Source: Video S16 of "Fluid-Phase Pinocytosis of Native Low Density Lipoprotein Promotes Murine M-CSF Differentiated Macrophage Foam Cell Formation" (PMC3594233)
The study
The authors grow macrophages from mouse bone marrow for a week with the growth factor M-CSF, measure how they take up native LDL and accumulate its cholesterol, and use inhibitors and mutant mice to test which cell components are involved. One uptake route they examine is macropinocytosis, the taking in of fluid in large vacuoles called macropinosomes.

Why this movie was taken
It tests the GTPase dynamin. Wild-type macrophages were pretreated for 30 min with 20 µM dynamin inhibitory peptide without serum or M-CSF, then given fresh serum-free medium with M-CSF (50 ng/ml) and the same peptide. The companion Video S15 shows the control peptide. Time-lapse phase contrast, 20X objective, 37°C, no fluorescent marker, single panel. Filmed during the 30 min treatment, one image every 10 s (180 images; the file repeats some frames). No clock or scale bar is visible in the frames supplied.

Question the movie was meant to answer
With the dynamin inhibitory peptide present, what do the cell edges and any vacuoles do over the 30 min with M-CSF?

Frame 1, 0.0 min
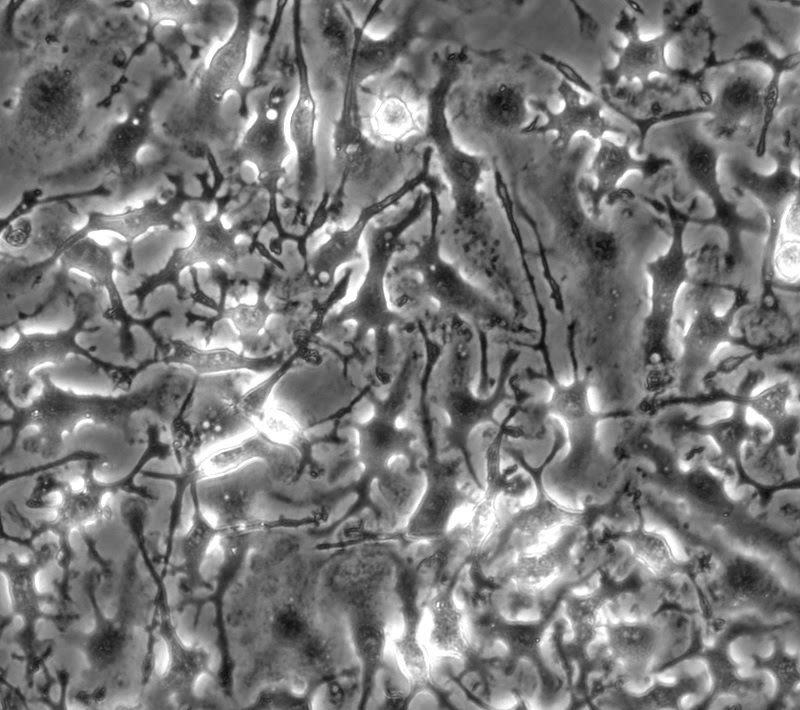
These are mouse bone-marrow macrophages, grown for a week in M-CSF and then held for 30 minutes without it. M-CSF normally activates its receptor tyrosine kinase, and from other work signalling through PI3K and Rac drives actin to push up membrane sheets, or ruffles. Some ruffles fold back and fuse, trapping medium, with any LDL dissolved in it, in macropinosomes that move inward, shrink and merge with lysosomes. Dynamin is a GTPase that pinches the necks of many endocytic vesicles, such as clathrin-coated ones. Whether macropinosomes need it is less settled, and the peptide, which blocks dynamin's binding to partners such as amphiphysin, tests that here, provided enough of it enters the cells.

At the start the macrophages are adherent and crowded. Some are spread thin around a dark, granular centre, while many have narrow, branched arms with scalloped edges between them, perhaps partly retracted during M-CSF withdrawal. A few are rounded and bright, so thicker or loosely attached. Dark, curled folds at some arm tips and junctions are probably small ruffles, though one frame cannot show whether they move. Only a few round, phase-bright bodies resemble vacuoles, and some may lie above or between cells, so large macropinosomes look sparse at this baseline.

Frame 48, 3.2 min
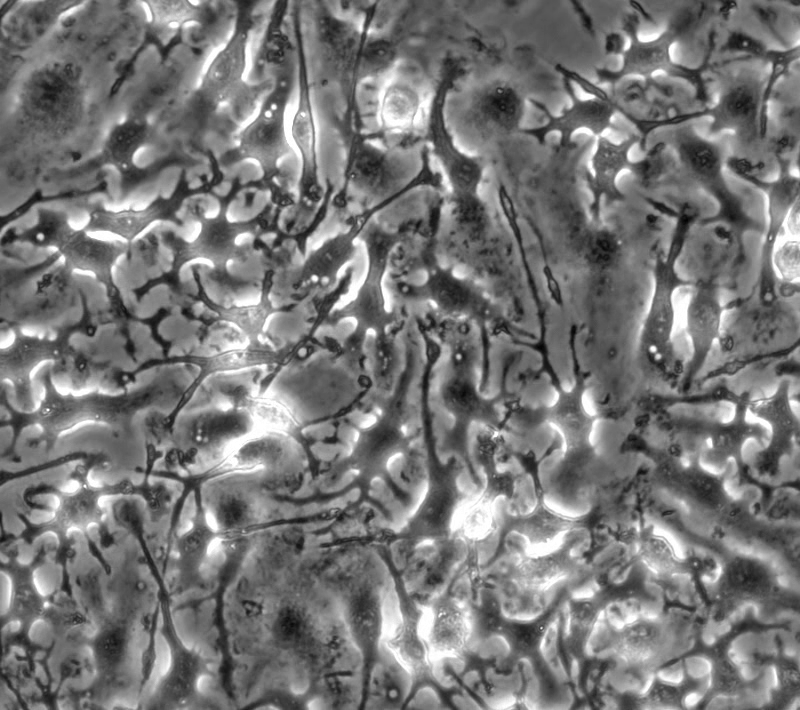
The macrophages are ruffling actively despite the dynamin peptide: the dark folds at arm tips and junctions curl, collapse and re-form within about half a minute, supporting the earlier guess that they are ruffles. This speed fits actin-driven membrane protrusion, probably through M-CSF, PI3K and Rac, although without a pre-M-CSF or control sequence here, the trigger is inferred. Branched arms also shift and remodel while most cell bodies stay anchored. The rounded cell loses some brightness and gains a fringed margin, so it may be starting to flatten.

Some ruffles close into small rings, a shape expected when a fold curls over medium, but phase contrast cannot show whether they have sealed. A few cells now show clearer pairs of phase-bright vacuoles, possibly new macropinosomes, whereas the cluster beside the bright elongated cell was already present at the start. So the peptide has not stopped ruffling, while its effect on vacuole formation remains open.

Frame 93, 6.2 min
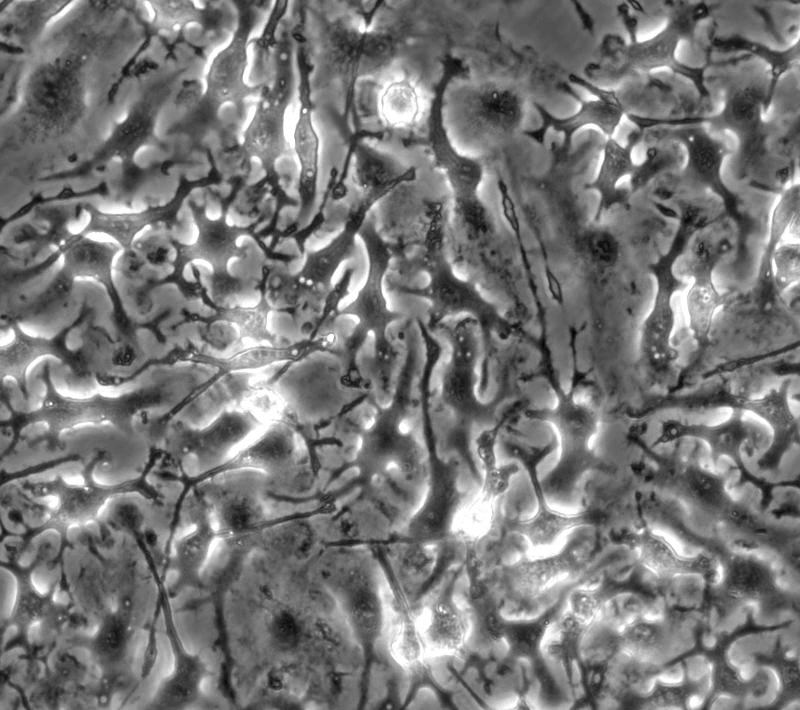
The macrophages keep ruffling vigorously with the peptide present, so the actin machinery that raises membrane is still working six minutes in. Ruffles now also churn over thin, spread sheets between the arms, where one dark, folded patch changes shape repeatedly, as well as at the arm tips. One arm of an elongated cell curls into a clear ring that is gone about half a minute later, leaving no obvious bright vacuole. Its fold may have reopened, or it may have sealed a vacuole too small or too poorly contrasted to see, so ring formation alone does not show completed uptake.

Bright vacuole-like bodies are not clearly accumulating: one group persists in the same cell for most of the interval, and another pair fades. These could be slowly processed vacuoles or lipid droplets, and focus may affect their brightness. Several arms retract or re-branch while cell bodies stay anchored. The rounded cell regains a little brightness and a more compact outline but does not return to its starting state, so its flattening has paused, with only a partial rounding back.

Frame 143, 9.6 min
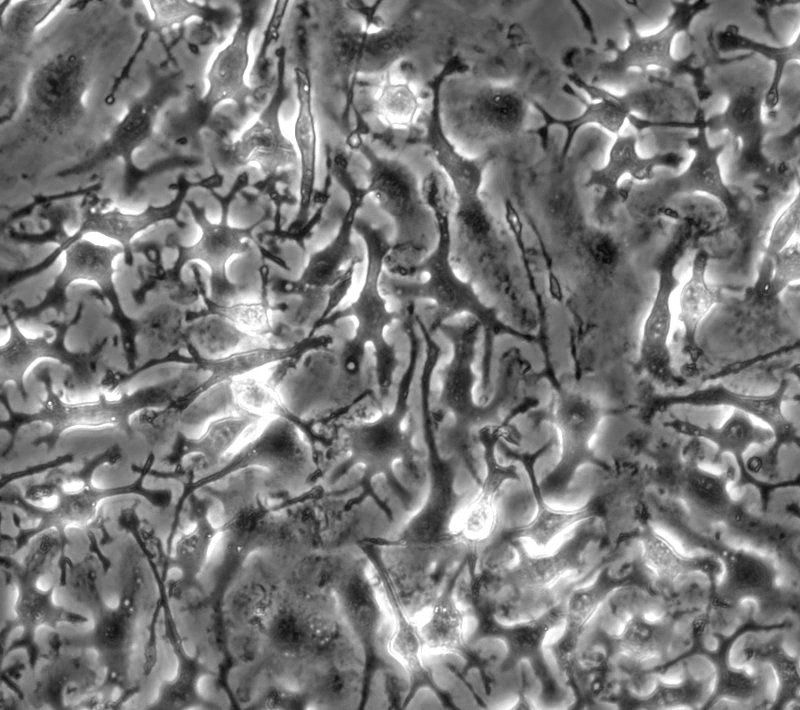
The macrophages now probably complete some fluid-filled vacuoles with the dynamin peptide present. At one arm tip, folded membrane rounds up within about half a minute into a dark-rimmed vacuole with a bright centre, which then stays almost in place for about three minutes. It outlasts the transient ring I described earlier, as expected of a sealed macropinosome, although phase contrast cannot exclude a stable open cup. The restless ruffle on a thin sheet also contracts into a bright-centred ring in the last minute or so; whether it has closed is unclear.

The row of bright bodies noted before becomes smaller and fainter. That fits macropinosomes losing fluid as they mature, and makes stable lipid droplets less likely, though a focus change could mimic it.

Ruffling has not slowed: one arm opens into a broad, folded fan, probably driven by branched actin, while other arms retract or re-branch. Without the control, a partial reduction in uptake remains possible.

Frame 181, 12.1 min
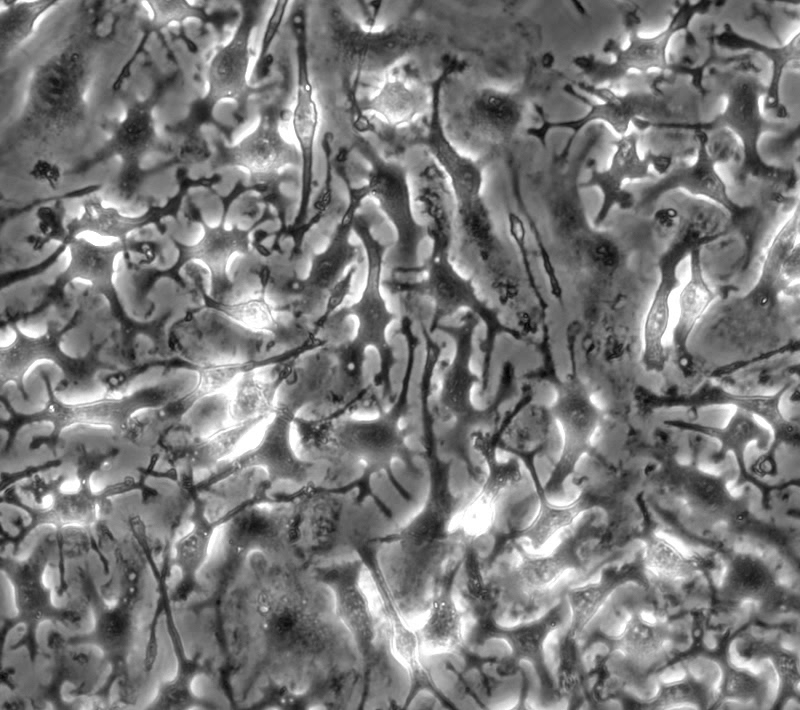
The macrophages keep converting arm tips into thin, ruffled sheets with the dynamin peptide present, so membrane protrusion still shows no sign of running down at 12 minutes. One folded tip opens within about a minute into a rounded, mottled sheet between two arms and persists, probably as branched actin pushes its edge outward. New dark folds also gather on neighbouring spread areas.

Closure remains less certain. A ruffle beside the star-shaped cell curls around a bright centre, unfolds, then curls again within two minutes, so at least some apparent cups reopen or are replaced instead of sealing. By contrast, the dark-rimmed, bright-centred body described earlier at an arm tip, beside a branched cell, stays in place throughout, as a sealed vacuole might, but it does not clearly shrink or move inward here, so its identity as a macropinosome is unproven.

The rounded cell, already losing brightness before this interval, flattens further by about 10.5 minutes and stays flat, its bright outline reduced to a scalloped margin, so its earlier partial rounding did not last.

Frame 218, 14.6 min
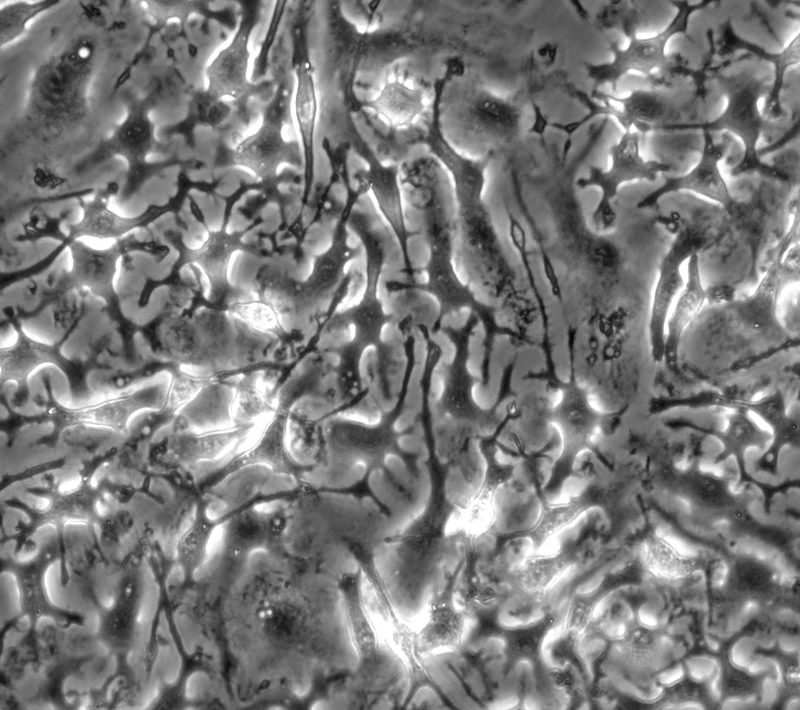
The macrophages now give the clearest evidence yet that macropinosomes can complete with the dynamin peptide present. In one broadly spread cell, a pale ring appears near its edge within about half a minute. Over the next two minutes it contracts into a compact, phase-bright body and moves toward the granular cell centre, quickly at first and then slowly. Shrinkage with inward movement is what a sealed macropinosome should show, probably as it loses fluid and is carried along the cytoskeleton. This is stronger evidence than the stationary bodies noted earlier. A second broadly spread cell probably completes uptake too: faint rings beside its own granular centre give way from about 12.6 minutes to two or three small, phase-bright bodies that persist. Neither cell can show whether closure is less frequent than normal.

Other folds still fail or remain open to question. A bright-centred curl at an arm tip near the star-shaped cell flattens into a dark, knobbed tip, leaving no obvious vacuole behind. On a thin sheet, restless ruffles resolve into a cluster of small rings that may be forming cups.

Ruffling therefore continues, while the rounded cell's margin draws into short spikes, perhaps retraction fibres.

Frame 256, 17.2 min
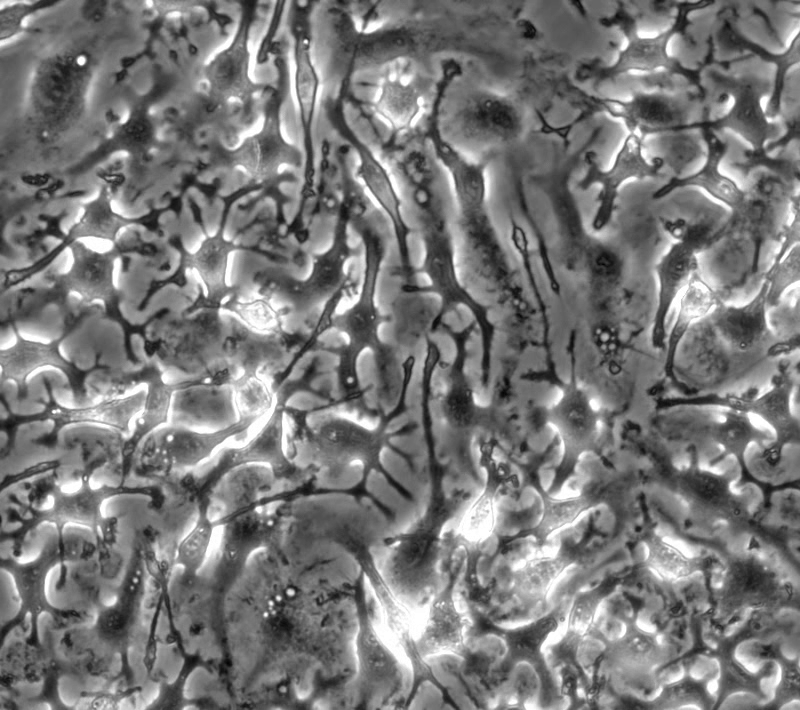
The macrophages now accumulate vacuoles with the dynamin peptide present, which strengthens the case that macropinosomes can still close. The small rings that I suggested were forming cups on a thin sheet turn, within about a minute, into a tight cluster of bright-centred bodies that persists. They probably sealed as a group after one bout of ruffling, and no longer reshape like open folds.

In the second broadly spread cell, the bright bodies near the granular centre increase from about three to a loose group of five or six, most appearing between about 15 and 16.5 minutes, just after dark folds churn over the same area. They probably formed from those ruffles and were carried inward, though I cannot trace each one to its source. Several small bodies also appear in a cell beside the compacting bright one. In the first broadly spread cell, the single vacuole stays compact and edges closer to the centre, so it has not reopened. A focus shift could brighten some bodies, but not readily explain gains in separate cells.

Ruffles keep re-forming at arm tips, so vacuole formation has not exhausted protrusion. One bright elongated cell retracts into a compact body.

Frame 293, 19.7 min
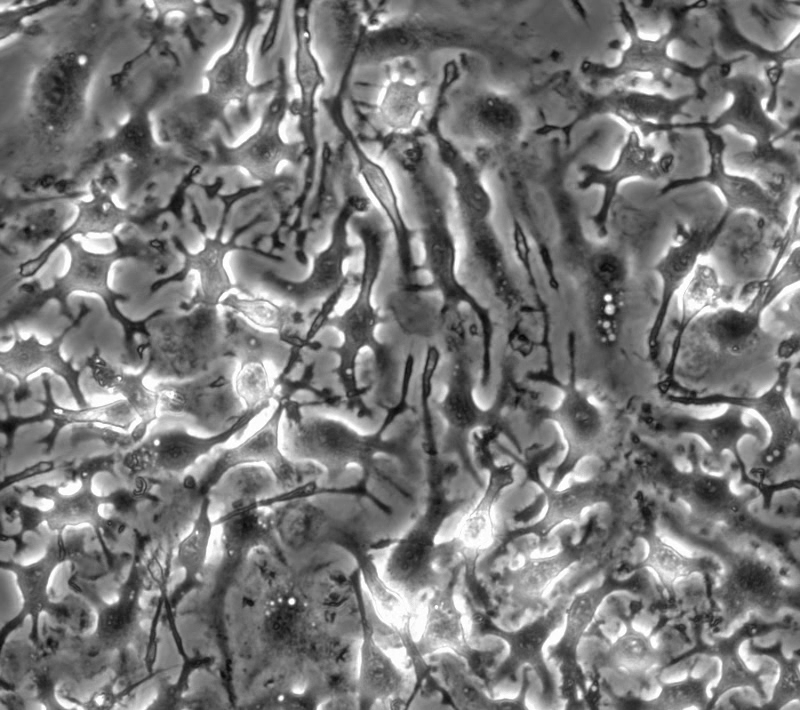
The macrophages now process vacuoles as well as forming them with the dynamin peptide present. The tight cluster that I suggested had sealed on a thin sheet is joined between about 18 and 19 minutes by fresh folds and small rings on the side facing the dark cell centre. Within the next minute, the crowd resolves into a short row of fewer, brighter, mostly larger bodies reaching toward that centre. Macropinosomes probably sealed here in a second bout, and some fused while moving inward. I cannot follow individual mergers, and rings that simply reopened would also lower the count. In the second broadly spread cell, most bright bodies become smaller but persist near the centre, consistent with fluid loss.

Elsewhere, a cell edge raises tall, curled ruffles from about 18.5 minutes, which crumple into a ring-studded knot by 19.7; whether these rings have closed is unclear. Ruffling therefore remains vigorous, and a neighbouring folded arm withdraws. The peptide does not visibly block the inward, maturing steps, though its potency in these cells is not shown.

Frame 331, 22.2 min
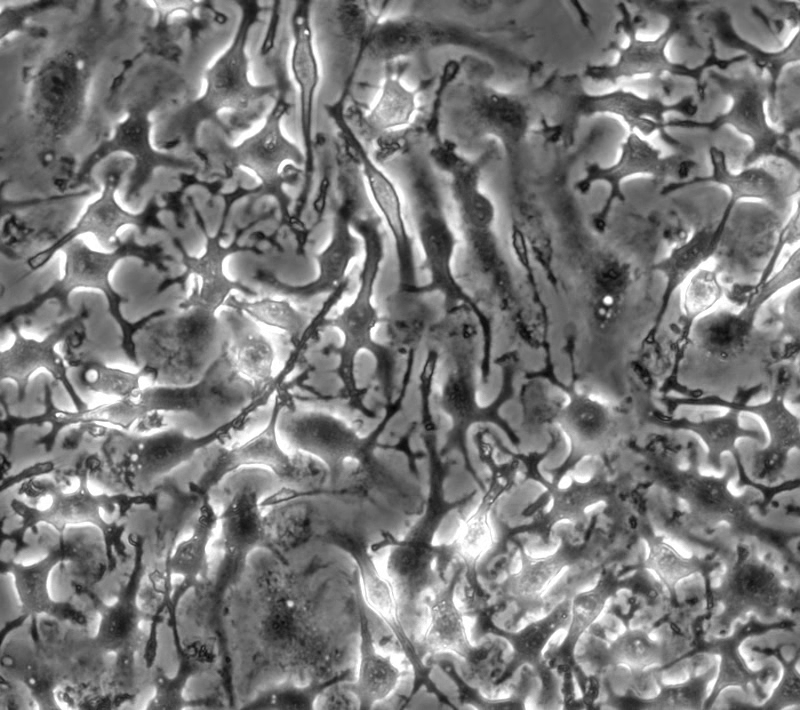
The macrophages fuse vacuoles and shrink them, so processing continues with the dynamin peptide present. In the row beside the dark cell centre, the two largest bodies touch and, between consecutive images at about 20 minutes, become one round body about a third wider than the larger of the pair. This is direct evidence of two vacuoles fusing, and such coalescence is only expected of closed compartments. The product then loses about a quarter of its diameter by 22 minutes, so more than half its volume, which fits fluid loss: in other macrophages, macropinosomes shrink as sodium and chloride leave with water [PMC9203271]. Its smaller neighbours dwindle to two or three faint ones. The bodies in the second broadly spread cell also fade to one small point, although focus could exaggerate this.

Uptake probably continues elsewhere: a ring-studded fold at the end of a narrow cell gives way by about 21 minutes to a round, bright-centred, dark-rimmed body. The fold pulls away while the body stays round and tightens, so it is probably a large, sealed macropinosome.

Folds still re-form at arm tips. One bright, compact cell flattens late, while a long neighbouring process thins and sprouts small side ruffles, so actin remodelling has not run down.

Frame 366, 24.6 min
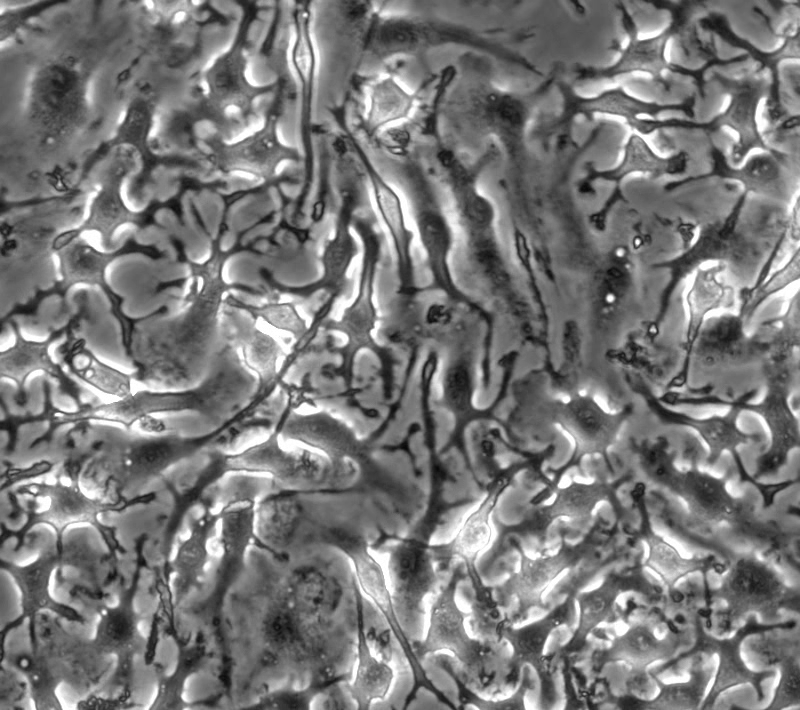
The macrophages still form and process vacuoles 24 minutes in, with the dynamin peptide present. At the end of the narrow cell, a new fold curls into a dark-edged ring by about 23.5 minutes, crumples, and by 24.6 minutes gives way to a large, pale-centred round body. This is probably a newly sealed macropinosome, though an open cup is possible until it shrinks or moves. Beside it, the vacuole left by the earlier ring-studded fold becomes steadily smaller while staying sharply outlined, which fits fluid loss better than a focus change or simple reopening.

The two spread cells I described as clearing vacuoles now start new activity. The second broadly spread cell raises a roughly circular patch of folds from about 24.2 minutes, resembling the circular dorsal ruffles that precede macropinocytosis in other cells. In the other, folds churn beyond the dark centre from about 22.6 minutes, and by 23.7 they leave a pale round body that tightens, brightens and moves toward that centre. Its fused vacuole keeps shrinking meanwhile. The earlier drop therefore probably marked a lull between bouts, not lasting shutdown.

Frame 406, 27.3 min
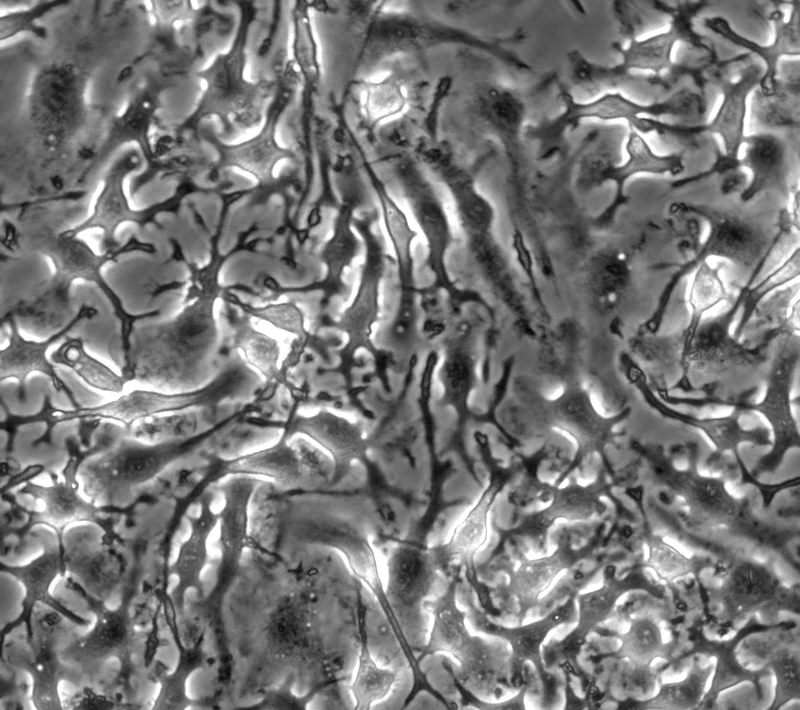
The circular patch of folds in the second broadly spread cell closes down, probably yielding macropinosomes despite the dynamin peptide. It contracts to a small knot within about a minute. By 26 minutes several small, bright bodies are scattered near the granular centre, and some persist to the end. That order fits a circular ruffle sealing into several vacuoles, though I cannot trace each body to the fold.

In the narrow cell, the large pale-centred body loses about a sixth of its diameter but stays round and bright, so a sealed, shrinking macropinosome is now likelier than an open cup. The older vacuole beside it dwindles to a faint dot, so this cell takes its vacuoles through in turn. In the other spread cell, the two bright bodies flanking the dark centre fade, and the newer one also shrinks, consistent with continued processing.

A long process near the star-shaped cell retracts from about 25.5 minutes, its tip crumpling into a knot, probably as adhesions release and actomyosin pulls. Ruffles still form at arm tips elsewhere.

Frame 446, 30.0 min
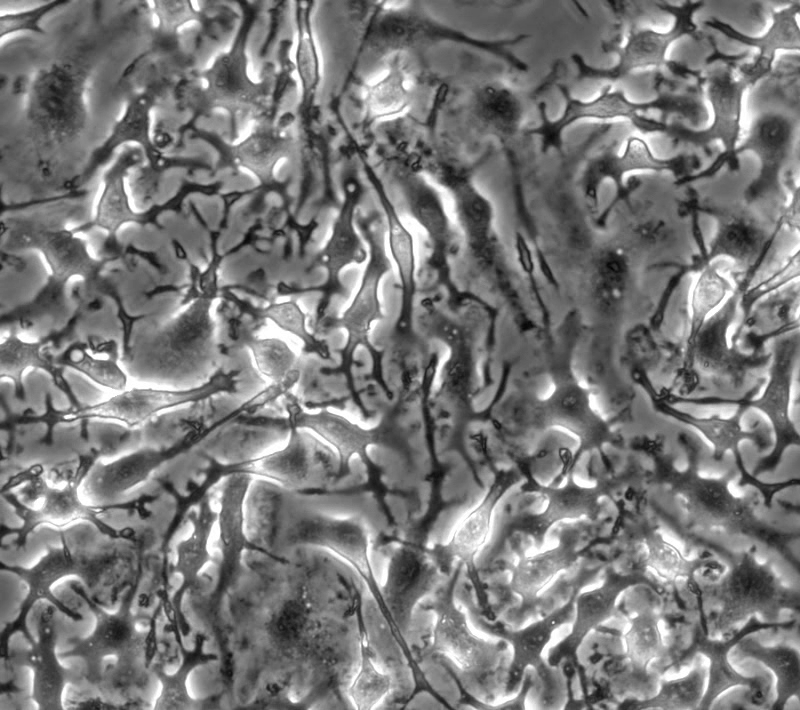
The macrophages are still ruffling and sealing vacuoles at the end of the 30 minutes with the dynamin peptide. At the tip of one narrow arm beside the star-shaped cell, a fold rounds up by about 28.3 minutes into a dark-rimmed, bright-centred body. Over the next minute and a half it moves two to three of its own diameters along the arm toward the cell body and becomes smaller, as a sealed macropinosome should. In the narrow cell followed earlier, the older vacuole has faded away and the large one is still round and slightly smaller, again fitting fluid loss after sealing. Small bright bodies in the broadly spread cell thin out, while fresh folds gather on another spread sheet from about 29 minutes.

One dark elongated cell narrows its broad front and ends in a forked tip, mostly in the last minute, probably as protrusion fails and actomyosin contracts.

Over the whole movie, the peptide blocks neither ruffling nor, very probably, macropinosome closure, fusion and shrinkage, so dynamin does not look strictly required. A partial effect is plausible: the companion control-peptide movie shows more and larger vacuoles per cell. That difference exists from the first frame, and those cells are much sparser, so it cannot be assigned to dynamin alone. How fully dynamin was inhibited is not shown.

